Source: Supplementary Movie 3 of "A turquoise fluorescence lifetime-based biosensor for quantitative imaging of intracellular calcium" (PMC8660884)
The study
The authors build a genetically encoded calcium sensor, Tq-Ca-FLITS, based on a turquoise fluorescent protein. It is read by fluorescence lifetime, which can be converted to a calcium concentration, and they try it in several cell systems.

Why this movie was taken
It tests the sensor in primary human umbilical vein endothelial cells (HUVECs) carrying a plasma membrane-targeted (Lck) version. The cells are filmed before and after adding 1 µM histamine; the time of addition is not printed in the frames seen. Left panel, grey: sensor intensity, which can change with calcium but also with cell shape, sensor amount or bleaching. Right panel: calcium concentration calculated from the lifetime, in false colour from dark purple (low) through blue and green to yellow-green (about 1.8 µM), with brightness following intensity. The printed clock (min:s) runs from 00:00 to 23:00 over 70 frames, about 20 s apart. Scale bar 20 µm.

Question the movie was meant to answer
Does calcium in these cells change over the recording, and if so when, where in each cell, and by how much?

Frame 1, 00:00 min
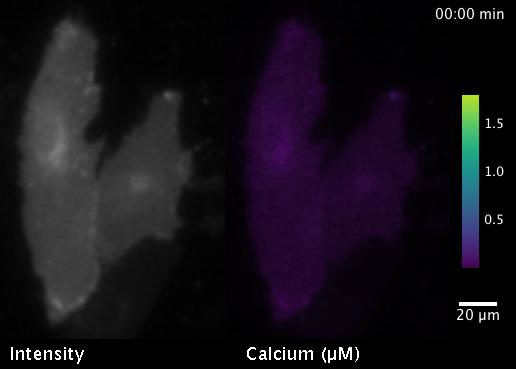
Two endothelial cells from an umbilical vein are at rest, with calcium beneath their membranes held low. One is long, the other smaller and pressed against its flank, and a much dimmer cell, probably a weak expresser, lies below them. The Lck tag anchors the sensor to the inner face of the plasma membrane, so it samples calcium just under the surface. Sensor also gathers near the middle of each cell, plausibly in Golgi or recycling membranes or where membrane overlaps.

In endothelium generally, pumps (SERCA into the ER, PMCA out of the cell) keep resting calcium near 0.1 µM against a large gradient. Histamine acts mainly through H1 receptors, Gq and phospholipase C to make IP3, which opens ER calcium channels; store depletion then opens Orai entry channels. The resulting calcium drives contraction and junction opening, nitric oxide synthesis and von Willebrand factor release. The experiment asks how this signal unfolds in each cell.

Both cells now read near the bottom of the calcium scale almost uniformly, although their intensity differs, so the longer cell's brightness more likely reflects sensor amount or membrane thickness than higher calcium. The bright tip of the smaller cell looks slightly bluer, too small a difference to call a local calcium rise. Nothing here suggests stimulation yet.

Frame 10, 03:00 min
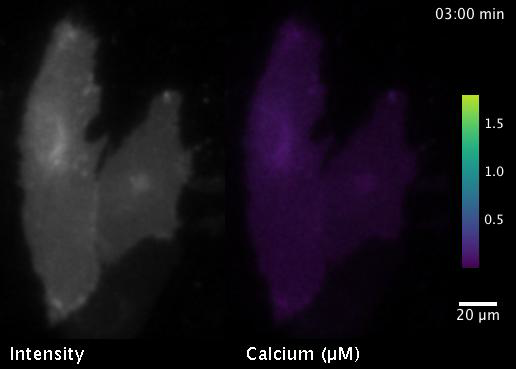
The long cell begins to let calcium rise around its middle and upper half while the rest of the system stays at rest. For about two minutes both bright cells hold a reading near 0.05 µM, as expected if pumping balances a small leak. From about 02:20 the reading around the sensor-rich middle of the long cell climbs steadily, reaching only about 0.1 µM at 03:00, while sensor intensity there grows by about a tenth. This sensor changes brightness as well as lifetime when it binds calcium (PMC12716836), so the two readouts agree on a real but very small rise, and sensor accumulation alone is an unlikely cause. The lower end does not change.

A regional start suggests a few IP3 receptor clusters opening on nearby ER, with pumps still containing the spread, but local entry would look similar. The smaller neighbour stays flat, so this could be spontaneous activity or the first sign of histamine reaching a more sensitive cell. The smaller cell's tip keeps its slightly higher reading, so it is a steady local feature rather than a response.

Beside the notch between the cells, the long cell's pointed process has lengthened by about 1.5 µm since the start, before any large calcium change.

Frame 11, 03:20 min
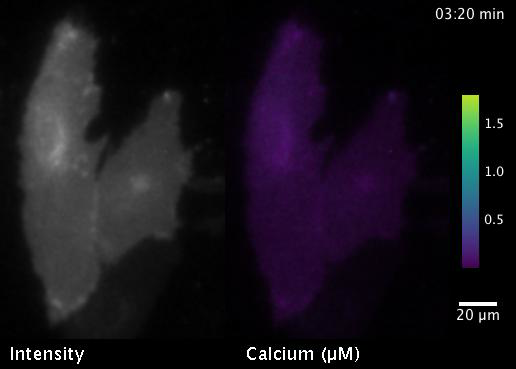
The cells are now tipping from a slow local rise into a shared response. In 20 s sensor intensity climbs by roughly 10 to 20% through the long cell's upper half and middle, by about a quarter in the smaller cell's lower corner and in the dim cell, and by about a tenth in the smaller cell's body. The long cell's lower end and the smaller cell's tip stay at their resting brightness, so a change in illumination cannot explain it; the sensor is probably binding calcium in all three cells.

The calcium reading has hardly moved yet. It stays slightly raised, near 0.08 to 0.09 µM, in the long cell's middle and upper half, and near rest in the smaller cell. Perhaps calcium was still climbing while this frame was recorded, so the lifetime estimate lags behind the brightness.

An onset shared by cells that were flat a moment ago fits histamine arriving, with IP3 receptors beginning to recruit one another, better than a spontaneous event in one cell. The long cell's earlier ramp runs straight into it, so that ramp was probably a precursor. In the smaller cell the rise starts on the side facing its neighbours, which leaves room for gap junctions or for an uneven arrival of the agonist.

The pointed process by the notch keeps lengthening slowly, and neither cell visibly contracts.

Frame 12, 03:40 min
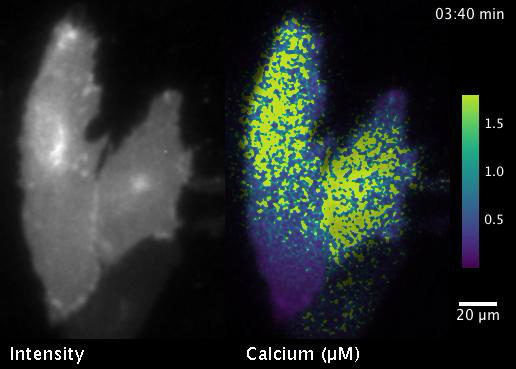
All three cells are now in the full calcium surge that began to show 20 s ago, most likely because histamine has reached them. Near-simultaneous onset, even in the dim cell, whose reading is noisier, fits a shared stimulus better than spontaneous firing, though gap junctions could help. IP3 receptors probably recruit one another through calcium-induced release, outrunning the pumps. Sensor intensity roughly doubles across most of both bright cells, as expected for a sensor that brightens on binding calcium.

The signal is uneven. The long cell climbs to the top of the scale in its upper half and middle, then grades down to roughly 0.3 µM at its lower end, where intensity rises by only about half. The smaller cell is high through its body and especially beside its neighbour, and only about 0.3 to 0.5 µM toward its tip. The regions that brightened first are now the highest and those that had not started are the lowest, so calcium is probably spreading toward the far ends, by diffusion or a regenerative wave, although weaker local release there would also fit. The fine mottling is probably noise near sensor saturation, not microdomains, so the peak is only roughly 1.8 µM or more.

Apart from the slowly lengthening process, outlines hold, so contraction is not yet visible.

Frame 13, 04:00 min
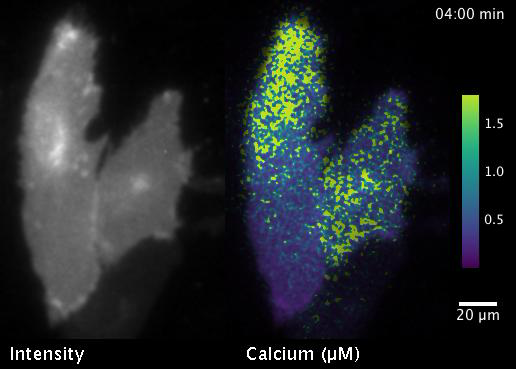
The cells are already clearing the first calcium surge in their middle regions, while regions that lagged now catch up. The reading falls through the long cell's middle and the smaller cell's body, where sensor intensity drops by roughly a tenth, and the dim cell's noisy signal thins out. SERCA and PMCA are probably overtaking a release that slows as ER stores empty and IP3 receptors inactivate. All of these regions remain far above rest, at nearly twice their resting brightness, which leaves room for continued release or Orai entry.

Meanwhile the smaller cell's tip, which read about 0.3 to 0.5 µM 20 s ago, gains scattered high readings, and the smaller cell's lower corner and the long cell's upper end stay near saturation. Calcium spreading outward, by diffusion or renewed release, would explain the late tip, as would later local release. The long cell's lower end climbs only slightly, to about 0.3 µM, and never approaches the upper half. That weakens the idea of a full-strength wave reaching it and favours regional differences in release or clearance, although a brief peak between frames could be missed.

The outlines still show no contraction.

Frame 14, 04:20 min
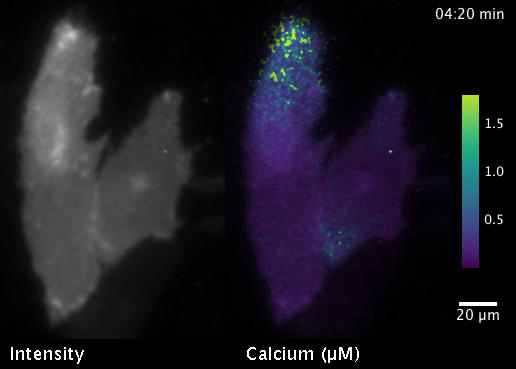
Pumping is now winning across most of the system, and the first calcium surge is collapsing less than a minute after its peak. The smaller cell falls from scattered near-saturated readings to roughly 0.13 µM in its body and about 0.2 µM toward the tip that rose late, still above rest. The dim cell drops almost back to baseline. Intensity falls steeply in all of them while outlines hold, which fits sensor molecules releasing calcium. IP3 receptors have probably closed, through calcium inhibition or emptied stores, leaving SERCA and PMCA largely unopposed.

Two regions lag. The long cell's upper end still has near-saturated patches, grading to about 0.25 µM around its middle and 0.15 to 0.2 µM in its lower half, and the smaller cell's lower corner beside its neighbour stays at roughly 0.4 to 0.5 µM. Local release or entry may persist there, or clearance may be slower. In both cells the regions nearest the strongest release empty last.

The steep fall elsewhere weakens my suggestion of strong continuing release or Orai entry there, though low-level entry balanced by pumps remains possible.

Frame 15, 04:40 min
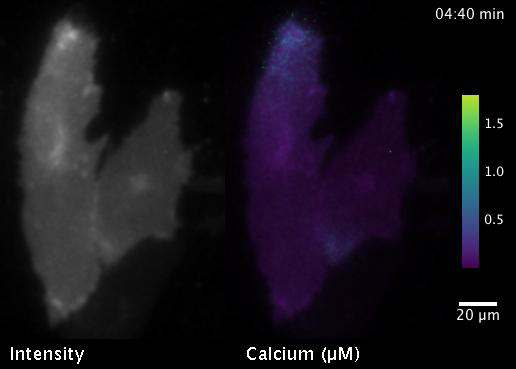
The last two pockets of raised calcium are now emptying, so the first pulse is almost over about a minute after it appeared. The long cell's upper end loses its near-saturated patches and reads roughly 0.3 to 0.5 µM, grading to near rest by its middle. The smaller cell's lower corner also drops, to perhaps 0.3 µM, while the rest of that cell is at baseline.

Both pockets fade where they are, with no rise in the membrane around them, so no regenerative wave is leaving them. Their late decline probably means that local release or entry is ending and SERCA and PMCA are catching up, although slower local clearance remains possible. A strong, sustained Orai entry now looks unlikely, but stores could be refilling through entry too small to register here.

Outlines hold in both cells, so this brief pulse has produced no visible contraction.

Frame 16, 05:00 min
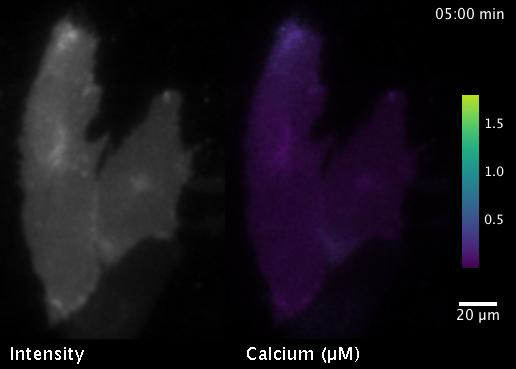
The two bright cells have almost finished clearing the first pulse, about 80 s after it appeared, while the dim cell starts to release calcium again. The long cell's upper end keeps draining, to roughly 0.15 to 0.25 µM. It loses its speckled higher readings and leaves a smooth, shallow gradient that reaches near baseline by the cell's middle.

The smaller cell's lower corner holds a faint residue of about 0.16 µM along the contact with its neighbour. Recovery is slower than the steep drop before 04:20. That is expected as calcium falls and SERCA and PMCA have less to transport, but a small local leak or Orai entry could also hold these pockets up.

The dim cell had returned to its resting brightness at 04:40. It now brightens by about a quarter throughout its visible area, and its noisy calcium reading edges up, while the brighter cells beside it fall, so glare from them is not the cause. It is probably beginning a second release, which suggests that histamine is still driving the cells and that their stores and IP3 receptors recover at different rates. In the intact endothelium too, neighbouring cells differ widely in agonist sensitivity and oscillate out of step (PMC4836367).

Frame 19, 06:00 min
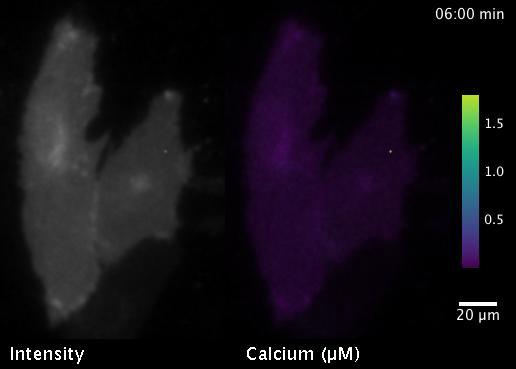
The dim cell completes a second calcium pulse while the two bright cells finish clearing their first. Its brightness peaks at about 30% above rest at 05:20, its reading lifts to perhaps 0.17 µM, and both are back at baseline by 06:00. This second release is much smaller than the first. It is confined to that cell, and the gap of about 100 s from the first peak is short, so its stores or IP3 receptors have probably recovered enough to fire again under continuing histamine.

The long cell's upper end drains to near baseline by 05:40, and its intensity dims in step, as expected if sensor molecules there are releasing calcium. The smaller cell's lower corner barely changes from 05:00 to 05:40, then fades to about 0.09 µM by 06:00.

That delay is hard to explain by slow pumping alone, so a small local release or Orai entry probably sustained the corner for a while before ending. The plateau coincides with the dim cell's pulse next to it, so coupling between them is possible but not shown. The smaller cell's tip keeps the slightly higher reading it had before the pulse.

The cell bodies still show no contraction. SERCA may now be refilling the ER stores, which this membrane sensor cannot show.

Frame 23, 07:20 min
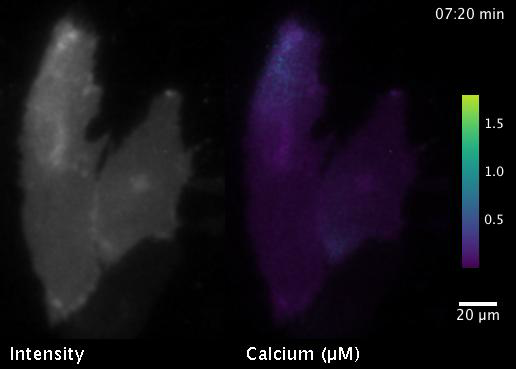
The two bright cells begin a second, local calcium rise after a brief rest, preceded by another pulse in the dim cell. The dim cell brightens by about a fifth at 06:40, some 80 s after its previous peak, and is already falling at 07:00. The smaller cell's lower corner stirs faintly at 06:40, reads about 0.14 µM at 07:00 and about 0.2 µM at 07:20. The long cell's upper end has lifted to about 0.1 µM by 07:00 and reaches roughly 0.25 to 0.33 µM at 07:20. Sensor intensity rises there by about half, as expected if the sensor is binding calcium.

The sites in the bright cells are the two regions that emptied last after the first pulse. Slow clearance alone cannot lift them from rest, so they are probably favoured sites of release or entry, perhaps with more ER close to the membrane or more sensitive IP3 receptors. Continuing histamine signalling with partly refilled stores would explain the return.

The long cell's lower half stays near baseline, and only a faint lift reaches into the smaller cell's body, so neither rise has become cell-wide. The corner and the upper end peak within 20 s of each other yet lie far apart, with quiet membrane between, which argues against simple spread across the contact. The dim cell keeps a different, faster rhythm, so the cells are not firing in unison. Outlines show no contraction.

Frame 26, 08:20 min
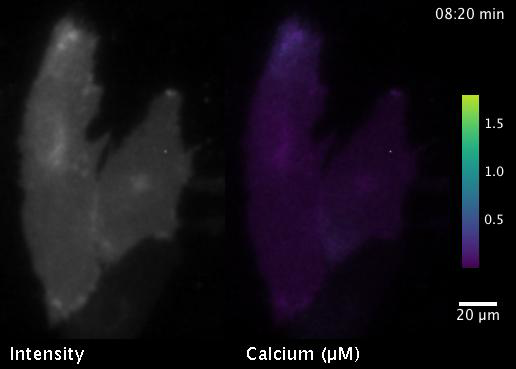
The bright cells contain their second calcium rise, which fades over about a minute without becoming cell-wide. In the long cell the raised zone is still at its peak, roughly 0.25 to 0.35 µM, near the upper end at 07:40. It then shrinks toward the extreme end, leaving about 0.2 µM there by 08:20, and sensor intensity dims along the same flank, as expected if the sensor is losing calcium.

The zone clears first where it borders resting membrane, so SERCA and PMCA probably overtake a weakening source that lies, or lasts longest, near that end. Partly refilled stores or less IP3 may have kept release too small to recruit the receptors beyond it.

The smaller cell's corner fades sooner, from about 0.2 to 0.14 µM by 07:40, then holds and lifts very slightly at 08:20. The two sites therefore decline on different schedules, which supports separate local sources.

The dim cell is at rest around 07:20 to 08:00 and brightens again by about a fifth at 08:20, its reading rising to about 0.15 µM. Together with its earlier pulses this makes a regular rhythm, one every 80 to 100 s, roughly twice as fast as the long cell's. Each cell probably sets its own pace through its receptor number, IP3 production and store refilling. Outlines again show no contraction.

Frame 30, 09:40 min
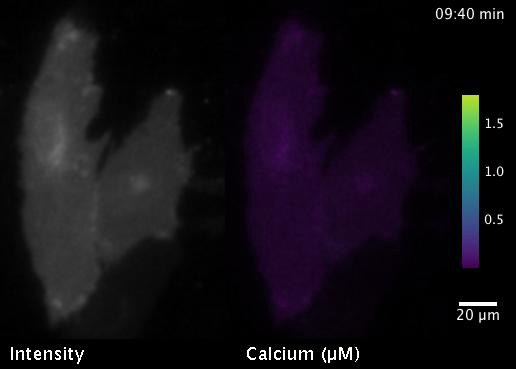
The cells finish clearing the second calcium rise and settle back to rest, probably because the local sources have closed and SERCA and PMCA are removing what remains. The long cell's upper end drops from about 0.2 µM to near baseline by 09:00, about two minutes after its rise appeared, and its intensity dims alongside. The smaller cell's lower corner outlasts it, keeping a faint residue of about 0.14 µM through 09:00 that is almost gone by 09:40. The corner also cleared slowly after the first pulse, so a weak local leak, entry or slower removal there looks like a repeated property of this cell.

The dim cell's latest pulse peaks between 08:20 and 08:40 and is over by about 09:00, returning to its resting brightness. Its continued pulsing through this phase suggests that histamine is still acting even while the bright cells go quiet.

Stores may now be refilling. In the bright cells, one full pulse followed by a weaker local rise could mean a waning response or a pause before another release; this quiet phase cannot say which. Neither outline shows contraction.

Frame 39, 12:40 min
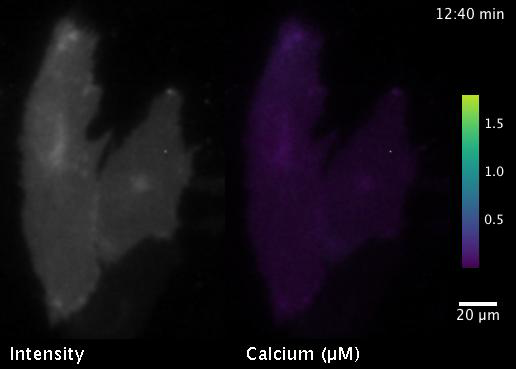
The bright cells make a third, weaker calcium rise at the same two sites, so the quiet phase was another pause. The dim cell pulses first, brightening by about a tenth to a sixth around 10:20. The smaller cell's lower corner stirs faintly from about 10:20 and reaches only about 0.13 to 0.16 µM by 11:40 to 12:00. The long cell's upper end begins to lift at 11:20, climbs over about a minute and peaks near 0.15 to 0.2 µM at 12:20, with its sensor intensity up by 30 to 40%. By 12:40 the long cell has cleared about half of this rise, with the remainder toward its extreme end, and the corner has nearly faded.

The long cell has now risen three times, with peaks about four minutes and then almost five minutes apart, each weaker and slower than the last. This fits slow oscillation under continuing histamine: stores refill and IP3 receptors recover, but H1 receptor desensitization or incomplete refilling probably limits each release. Pulsed local entry could look similar. Return to the same places is what fixed release sites would give; in another human cell type, IP3 receptor puff sites stay put for many minutes (PMC5702060). The corner's early lift hints at a lower threshold there or a weak standing leak, though it is small. Outlines show no contraction.

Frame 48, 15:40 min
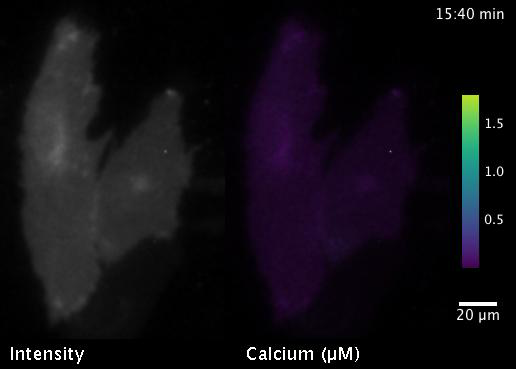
The long cell finishes clearing its third rise and rests, while the smaller cell's lower corner stays weakly raised. The long cell's upper end loses its residue by 13:20 and then stays near baseline; any lift in its upper half at 15:40 is too slight to call. In the smaller cell, the corner beside its neighbour never quite clears. It holds about 0.11 µM, creeps up to about 0.14 µM by 15:20, with its brightness about 30% above the rest of the cell's trend, and eases again at 15:40. A lift lasting more than two minutes looks more like a standing leak or entry than a discrete release.

The dim cell brightens weakly once more, by about a tenth around 13:40, the faintest of its pulses that can be followed with confidence. Its response therefore seems to be fading too.

The long cell's earlier peaks came about four and five minutes apart, so a fourth rise would be due about now. Its absence so far cannot separate a lengthening interval from a response that is dying out as H1 receptors desensitize or stores refill incompletely. The cell bodies still show no contraction.

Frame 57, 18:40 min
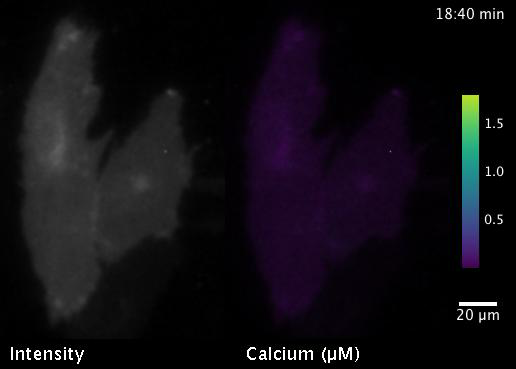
The long cell makes a fourth, strongly damped rise in the same upper end, and by 18:40 it is back at rest. The lift begins around 16:00 to 16:20, peaks at 17:00 at only about 0.1 to 0.15 µM, and is gone by about 18:20. Sensor intensity rises with it, by roughly 15 to 20% over its declining trend, and only in the upper half, so this is a real calcium event rather than flicker. Its peak falls almost five minutes after the third, so the interval has stayed near its last value while the amplitude has shrunk to a fraction of the first local return.

The smaller cell's lower corner stays weakly raised, at roughly 0.1 to 0.12 µM, and drifts without a discrete peak, so it did not develop a rise of its own here. Its persistence fits a small standing leak or entry better than a discrete release.

Waning H1 signalling, leaving too little IP3 for receptors to recruit one another, would explain the decline, as would poorly refilled stores; this membrane sensor cannot separate them. The nearly constant interval suggests that recovery time is set by something that changes less than the size of the release. The cell bodies still show no contraction.

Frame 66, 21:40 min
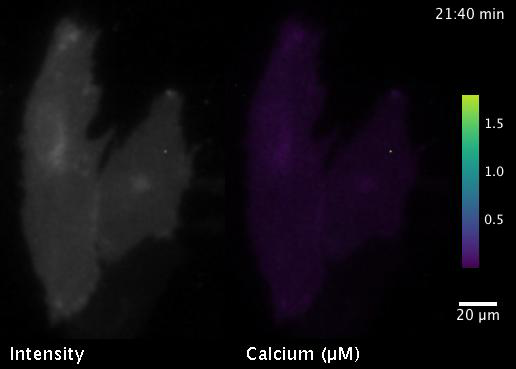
Both bright cells stay essentially at rest for these three minutes, with pumping by SERCA and PMCA apparently matching whatever calcium still leaks or enters. The smaller cell's lower corner keeps a faint lift, about 0.12 µM at 19:20, again beside its neighbour, then settles close to baseline by 21:40, which fits a fluctuating weak leak or entry better than a discrete release.

The long cell's upper end stirs at most marginally around 21:00 to 21:20, reading below 0.08 µM with about 5% more sensor intensity. That is about four minutes after its fourth peak and in the favoured region, so it may be the last trace of the cycle, but it is too small to count as a fifth rise.

The quiet strengthens the case for a response that is dying out, probably through H1 desensitization or falling IP3, although a longer interval remains possible. The main cell bodies show no contraction that follows the calcium pulses.

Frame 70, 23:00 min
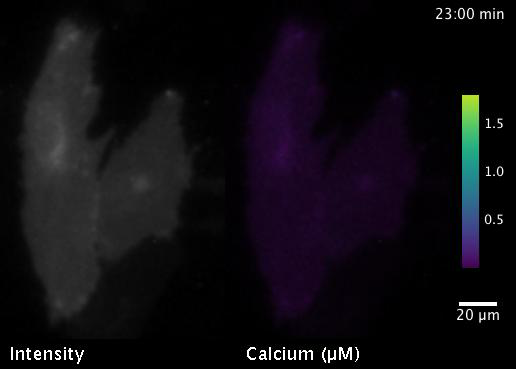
The cells end the recording at rest, with pumping still balancing whatever calcium leaks or enters. The long cell's upper half stays only marginally above its lower half and never climbs into a fifth rise. The smaller cell's lower corner stays close to baseline, and its tip keeps the small offset it had before any response. Sensor brightness has dropped by over a quarter even where the calcium reading is flat, so this slow dimming is probably bleaching, not falling calcium.

Across the movie, calcium rose once in all three cells, from about 0.05 µM in the two bright cells to roughly 1.8 µM or more in the strongest regions, and mostly cleared within about a minute. Three weaker rises returned at the long cell's upper end, four to five minutes apart, with fainter ones at the smaller cell's corner. The dim cell pulsed faster, at least five more times about 80 to 110 s apart by 13:40 if one very faint pulse near 12:00 is counted. All of this damped away. That fits a waning histamine response, through H1 desensitization, falling IP3 or poorly refilled stores. Without a marked addition time or a store readout, the cause remains a guess.

The cells did change shape slightly but slowly: the pointed process by the notch lengthened by about 5 µm, the smaller cell's free flank crept outward by nearly 2 µm, and the long cell narrowed by about 1 to 2.5 µm in its upper half. None of these steps with a calcium pulse, so they look like slow edge movement rather than a calcium-triggered contraction.

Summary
Histamine acts in endothelium mainly through H1 receptors and IP3, which releases ER calcium; store depletion can open Orai channels, while SERCA and PMCA restore rest. The membrane-anchored sensor reads calcium beneath the surface of these cells. Both bright cells began near 0.05 µM. The long cell's middle and upper half crept up to about 0.1 µM from 02:20 to 03:00. At 03:20 sensor brightness began to rise in all three cells, and at 03:40 the surge was full. The long cell's upper half and the smaller cell's body reached about 1.8 µM or more, while the long cell's lower end reached only about 0.3 µM. Most membrane cleared by 04:40 to 05:00, and the last pockets by 06:00. Weaker rises returned at the long cell's upper end, peaking near 07:40, 12:20 and 17:00. The smaller cell's lower corner also rose faintly and repeatedly. The dim cell pulsed faster, with peaks near 05:20, 06:40, 08:20, 10:20 and 13:40. The bright cells were at or near rest at 23:00. This damping fits waning receptor signalling or incomplete store refilling, neither of which was measured.

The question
Calcium does change, and the movie answers when and where clearly but how much only partly. The main rise starts by 03:20 and is at its height at 03:40 to 04:00, when near-saturated readings fill the long cell's upper half, scattered high readings fill the smaller cell, and the long cell's lower end reads about 0.3 µM. At 06:00 all three cells are back near baseline. Later rises in the bright cells are local, reaching roughly 0.25 to 0.35 µM at 07:20 to 07:40, 0.15 to 0.2 µM at 12:20 and 0.1 to 0.15 µM at 17:00 in the long cell, and about 0.2 µM or less in the smaller cell's corner. First peaks are lower limits because readings saturate. Brightness rises and falls with the calcium reading in each event, so two readouts agree. The addition is not marked and there is no matched untreated recording. Endothelial cells in the same paper's migration movie, filmed for 12 minutes with no histamine mentioned, show no comparable pulse, so histamine is the likely cause, not a demonstrated one.

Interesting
The long cell responds mainly at one end, where all three of its later rises are centred. ER close to the membrane, sensitive IP3 receptors or uneven histamine delivery could explain this; elsewhere, IP3 receptor release sites stay fixed for many minutes (PMC5702060). I am confident of the pattern, not the cause. Imaging an ER marker and cytosolic calcium together, uncaging IP3 locally and reversing the flow would test it.

The dim cell keeps its own rhythm, about one pulse every 80 to 110 s, while the long cell cycles every four to five minutes. In intact endothelium, neighbouring cells also differ in sensitivity and oscillate out of step (PMC4836367). Confidence is good up to about 10:20 and lower later, as the signal fades. The smaller cell's lower corner, which touches both neighbours, clears slowly and stirs before the long cell's third rise; standing entry or a low threshold would fit. Removing external calcium, or blocking Orai or gap junctions, with faster imaging, would help.

Beside the notch between the cells, the long cell's pointed process lengthens by about 5 µm. It was already lengthening before the calcium surge and did not step with any pulse, so calcium is unlikely to have started it. The long cell also narrows slightly in its upper half. In dermal microvascular endothelium histamine opens gaps within about three minutes (PMC6125323); nothing of that kind follows the surge here. Untreated controls with VE-cadherin and actin markers, plus calcium chelation, would test what drives the slow movement.

